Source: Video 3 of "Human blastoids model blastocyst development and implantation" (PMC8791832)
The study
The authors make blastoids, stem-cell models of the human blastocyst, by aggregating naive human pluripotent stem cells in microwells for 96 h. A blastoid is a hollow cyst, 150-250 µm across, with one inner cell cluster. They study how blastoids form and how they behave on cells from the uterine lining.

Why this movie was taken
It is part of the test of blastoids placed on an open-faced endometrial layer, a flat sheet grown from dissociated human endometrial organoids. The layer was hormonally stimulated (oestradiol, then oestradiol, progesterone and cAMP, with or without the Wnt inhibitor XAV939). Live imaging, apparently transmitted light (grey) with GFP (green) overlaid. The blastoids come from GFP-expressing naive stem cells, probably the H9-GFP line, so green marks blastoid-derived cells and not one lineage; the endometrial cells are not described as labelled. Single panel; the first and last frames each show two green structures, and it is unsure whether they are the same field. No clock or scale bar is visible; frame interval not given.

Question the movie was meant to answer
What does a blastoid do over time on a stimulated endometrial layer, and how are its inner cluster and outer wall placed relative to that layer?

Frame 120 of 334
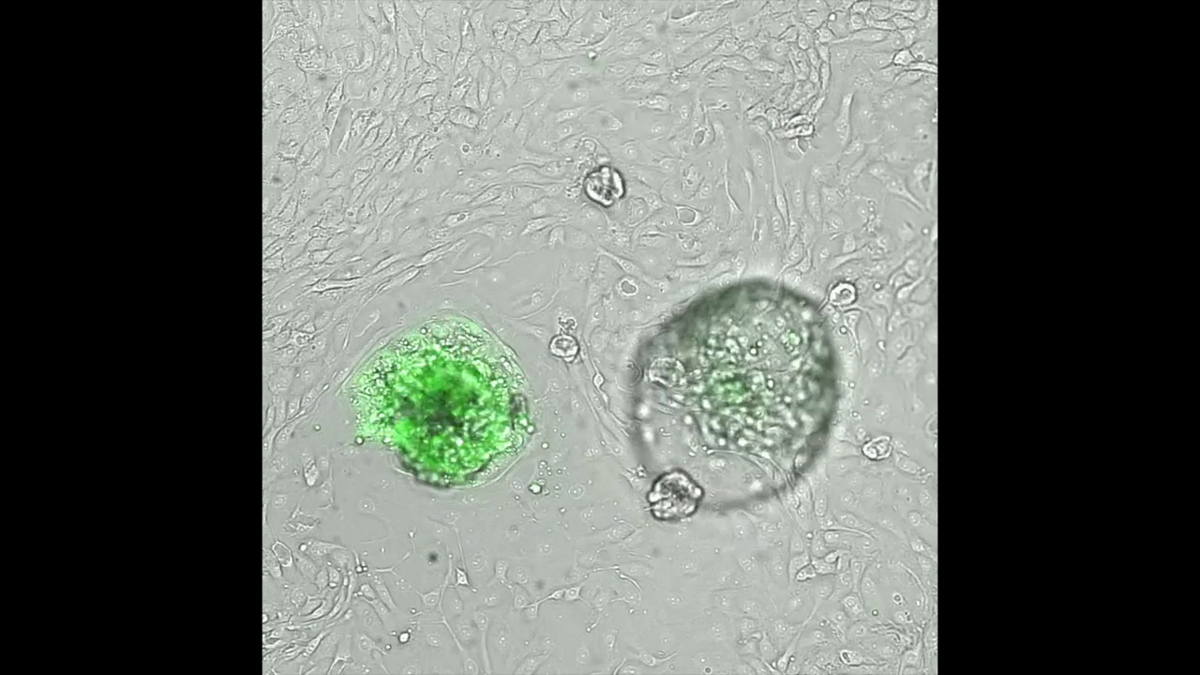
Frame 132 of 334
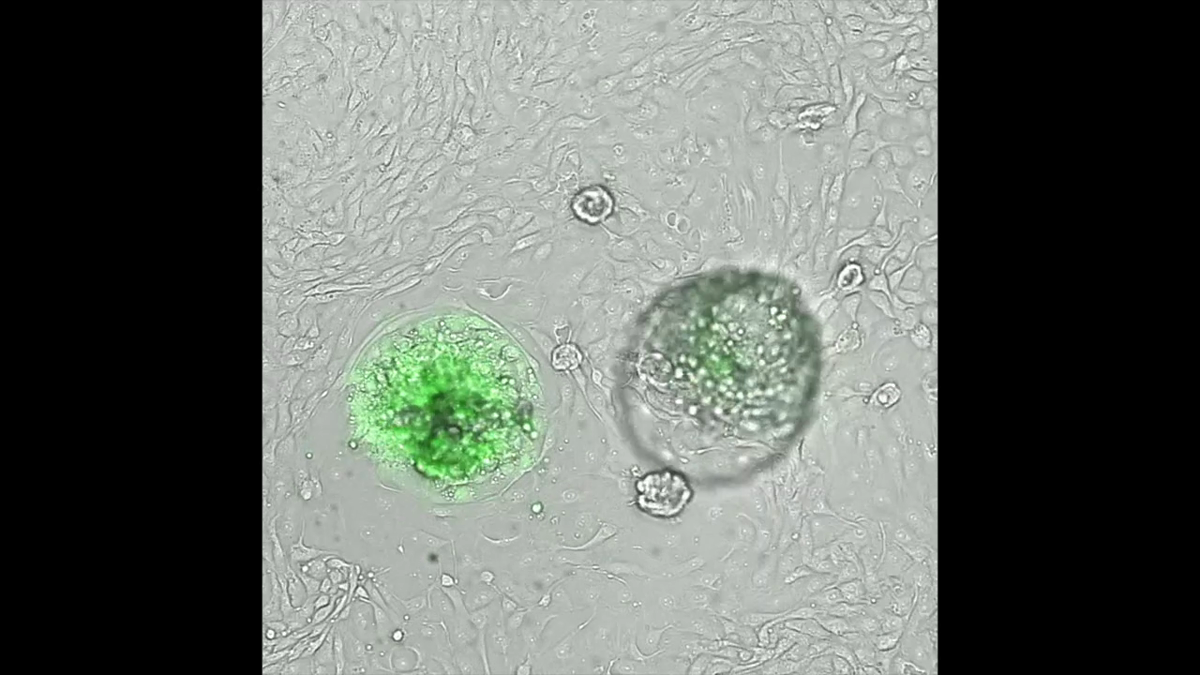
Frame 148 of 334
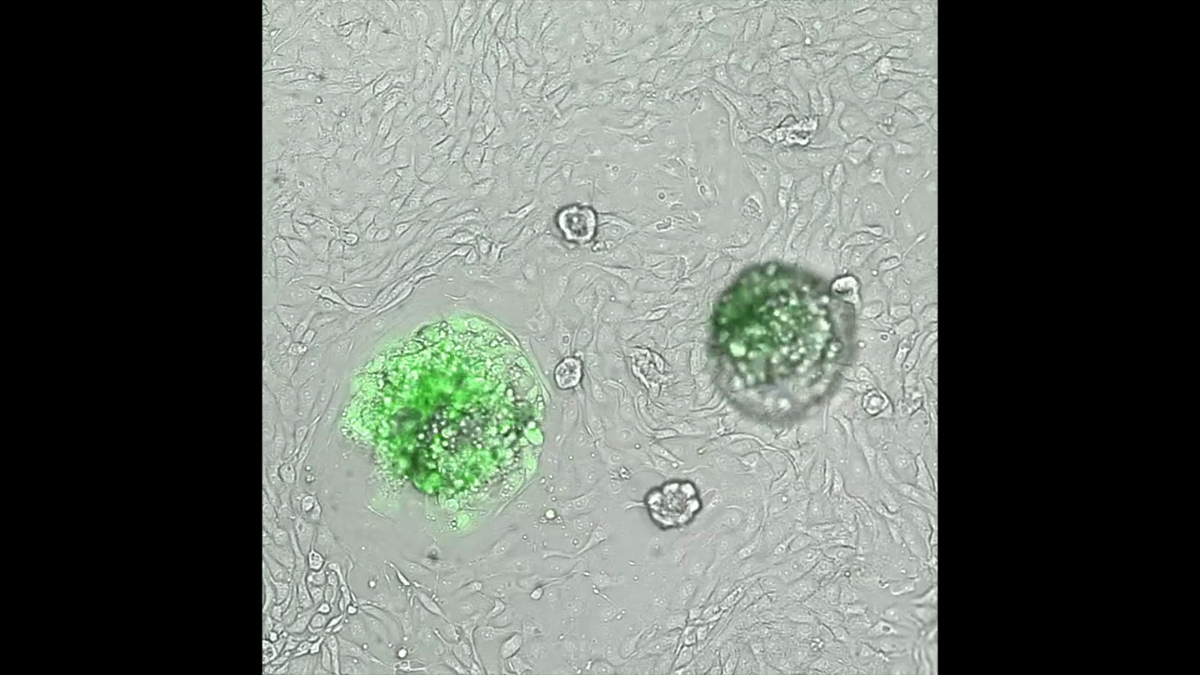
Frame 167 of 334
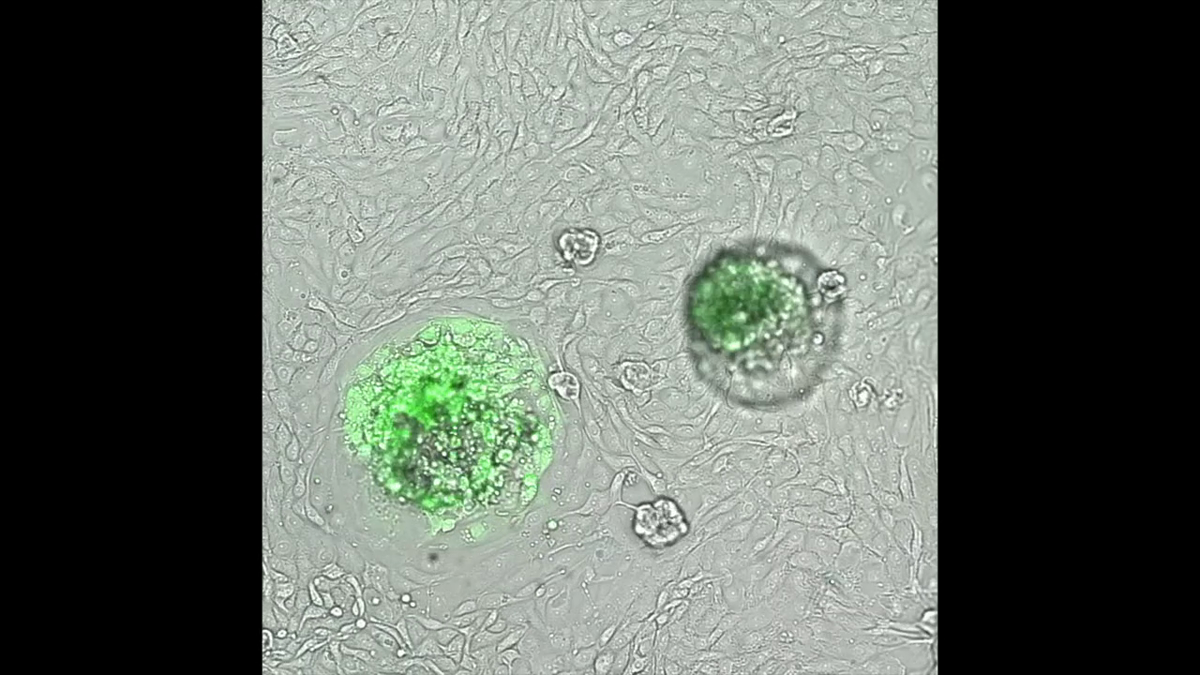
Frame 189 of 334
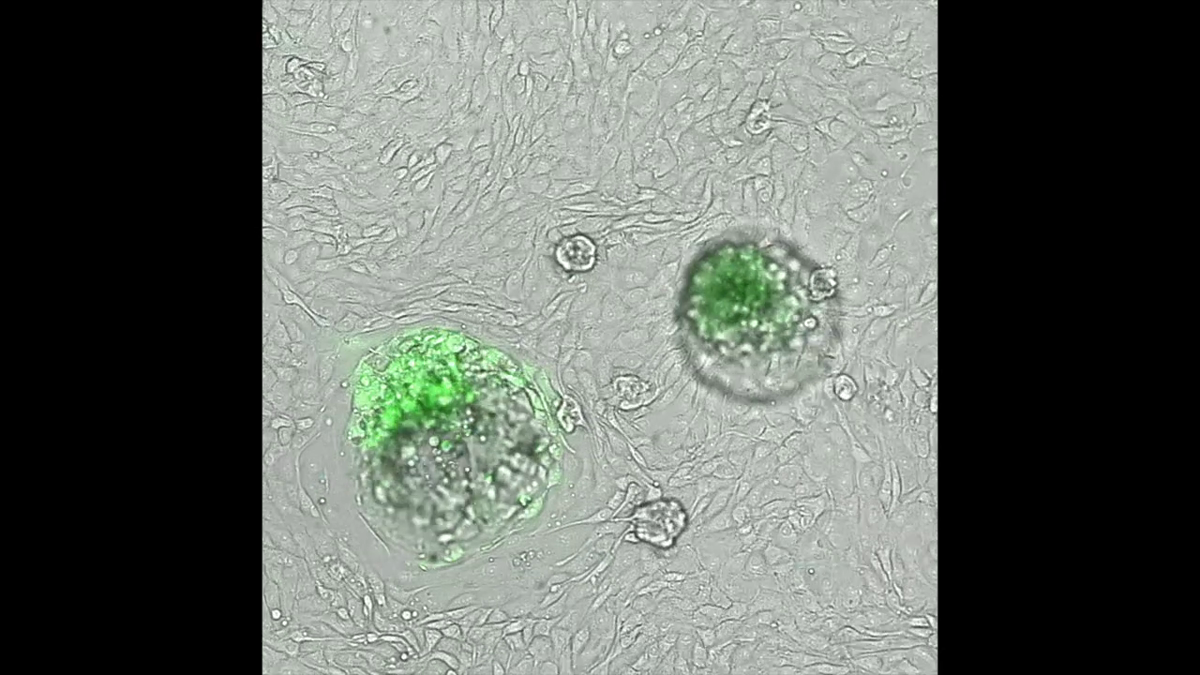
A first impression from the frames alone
The old GFP-rich to GFP-poor axis seems to return after spreading, with a dome rising on the former cavity side. Seen: before collapse this blastoid has a GFP-rich end and a pale, cavity-bearing end toward its lower side. After two collapses and outgrowth on nearly all sides, it ends with a GFP-rich sector on the original GFP-rich side. A rounded, blurred, GFP-poor mound with a sharp thin margin lies on the former pale side (frames 172-195). Inference: the wall cells may have kept their identity and resumed pumping, lifting a second fluid-filled blister inside an attached outgrowth. If so, flattening onto the endometrium would not end the cavity programme, and the dark part would be tissue architecture rather than only death. Against this, GFP-bearing cells covered the lower flank in between, total GFP falls, and no clean cavity is resolved.

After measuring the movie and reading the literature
Attached blastoid raises a mound after flattening
In one model human embryo that had collapsed and spread flat on uterine lining cells, one side then lifted out of focus into a rounded, dim mound; whether it is a new fluid-filled blister or a heap of cells, and whether it comes from the old cavity wall, was not tested.

The deciding tests come first: height, fluid, cell death and cell origin cannot be measured in this movie, and the one optical hint of fluid that could be sought, brightening, was not found. What follows rests on one blastoid, the only one of two that spread.

The smaller blastoid collapses at about frames 91-97 and spreads on the endometrial layer. From about frame 169 part of the spread tissue rises into a rounded, GFP-poor mound. The movie has only 96 distinct images, ending at frame 195.

The mound is real. Sharpness falls by more than half in 9 of 12 sectors, from about 1.0 to 0.2 in its centre, while the GFP-rich tissue beside it and the surrounding layer change little. Green signal falls with it, locally, and is steady in the bright sector, which excludes bleaching or a display change. A thin rim with scattered green cells stays in focus, as expected for a lifted cap with an attached edge.

Fluid is the leading single cause, at about 45%, but is not shown. The mound is paler than the two compact collapsed masses, and the neighbour shrinks and refills in the same movie. Against it, compact aggregates are just as unsharp, no clear cavity is seen, there is no marked brightening, and flow shows no clean outward stretching. A heap of dying cells or a contracting outgrowth remains possible; the north rim retracts late.

The claim that the old axis returns is weaker. The GFP offset pointed at 77-88 degrees in three of four early frames, almost vanished and turned to the other side during spreading, and ended at about 114-140 degrees depending on the reference. The bright mass stayed where it had settled, so nothing needed to return. Lifting began on the lower-to-right side and reached the left and lower-left, where dark wall remnants were last seen, 10 or more frames later. Retained wall identity is untested and unsupported.

The paper cites this movie for polar attachment and describes no second dome in the passages read. It shows inflation cycles only in forming structures (Ext. Data Fig. 1n) and cavity loss in unattached blastoids. Ext. Data Fig. 8h shows a bright cluster beside a GFP-void patch, uncommented. The nearest opened paper finds attached human embryos either expanded or collapsed at one time point. What is left as new is one time-lapse example of lifting after spreading. No other movie tests it. A z-stack with a fluid tracer and death dye would decide it.

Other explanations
1. Thick heap of dying or rounding cells losing GFP (about 30%). For: GFP falls locally by more than half, refractile granules persist, texture is lumpy, the area does not clear, and sharpness cannot separate heap from dome. Against: paler than both compact masses, the rim keeps advancing, no shedding burst like that at frames 97-101.

2. Contraction or piling up of living outgrowth (about 20%). For: endometrial tissue to the north moves toward the outgrowth at 181-195 (flow -8.9 px), the northern rim retracts, no clearing. Against: the southern rim advances at the same time.

3. A cavity of another lineage (amnion-like or yolk-sac-like) (about 5%). For: the paper finds pro-amniotic-like cavities in some blastoids after 4 days of culture. Against: those lie within the epiblast cluster, whereas this mound lies beside the GFP-rich mass.

4. Global defocus, bleaching or display change: rejected, because the top GFP and the surrounding layer stay steady.

5. Axis memory against chance or geometry: the bright mass stayed put and the sheet spread and lifted beside it, so rough alignment is expected without retained identity. For one blastoid, agreement within 60 degrees arises about one time in three at random.

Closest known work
Nearest opened: PMC9398450 (passages): human embryos on Ishikawa cells after 48 h, 18/46 expanded and 28/46 collapsed, collapsed ones more often invasive. Same: cavity state varies after attachment. Differs: fixed end-points. Left as new: one time-lapse case in which a collapsed, spread structure later raises a mound.

PMC8791832 (source; opened): inflation and deflation before attachment; cavity loss in unattached culture; no re-inflation after spreading in the passages read.

PMC13287814 (opened at passages): PALLY+DMSO blastoids on Matrigel collapse, spread and flatten, then form amniotic-like cavities in the epiblast; no dome beside the cluster in the passages read.

PMC10889356 (opened at passages): adhered blastoids contain syncytial cells around OCT4 cells with an inner cavity; no time course of flattening and refilling found.

PMC7617227 (opened at passages): the group's protocol; collapse appears only as a formation problem.

PMC13586697 (abstract opening only, not opened): mouse dome-shaped trophoblast stem cell colonies; fluid not mentioned in the text shown.

Searches 22-24, 26-28, 35, 36, 38 gave no match in the titles and openings returned.

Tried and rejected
Automatic masks missed the pale end before collapse and part of the mound at the end, so hand-set ellipses and a fixed circle were used for the axis. One of four ellipses (f28) gave the opposite direction; circle angles before about f140 are biased because the body was not yet centred in it. Optical flow gave no clean radial expansion (181-195: E -2.5, S -0.2 px); vertical lifting would be missed, so it neither supports nor excludes inflation. Sector brightness showed no marked clearing, against fluid or neutral. Total GFP as a marker of collapse worked for the small but not the large blastoid. Wall cells could not be followed through frames 106-170. Global defocus, bleaching and splicing were rejected; duplicate frames and the frozen tail were accounted for.

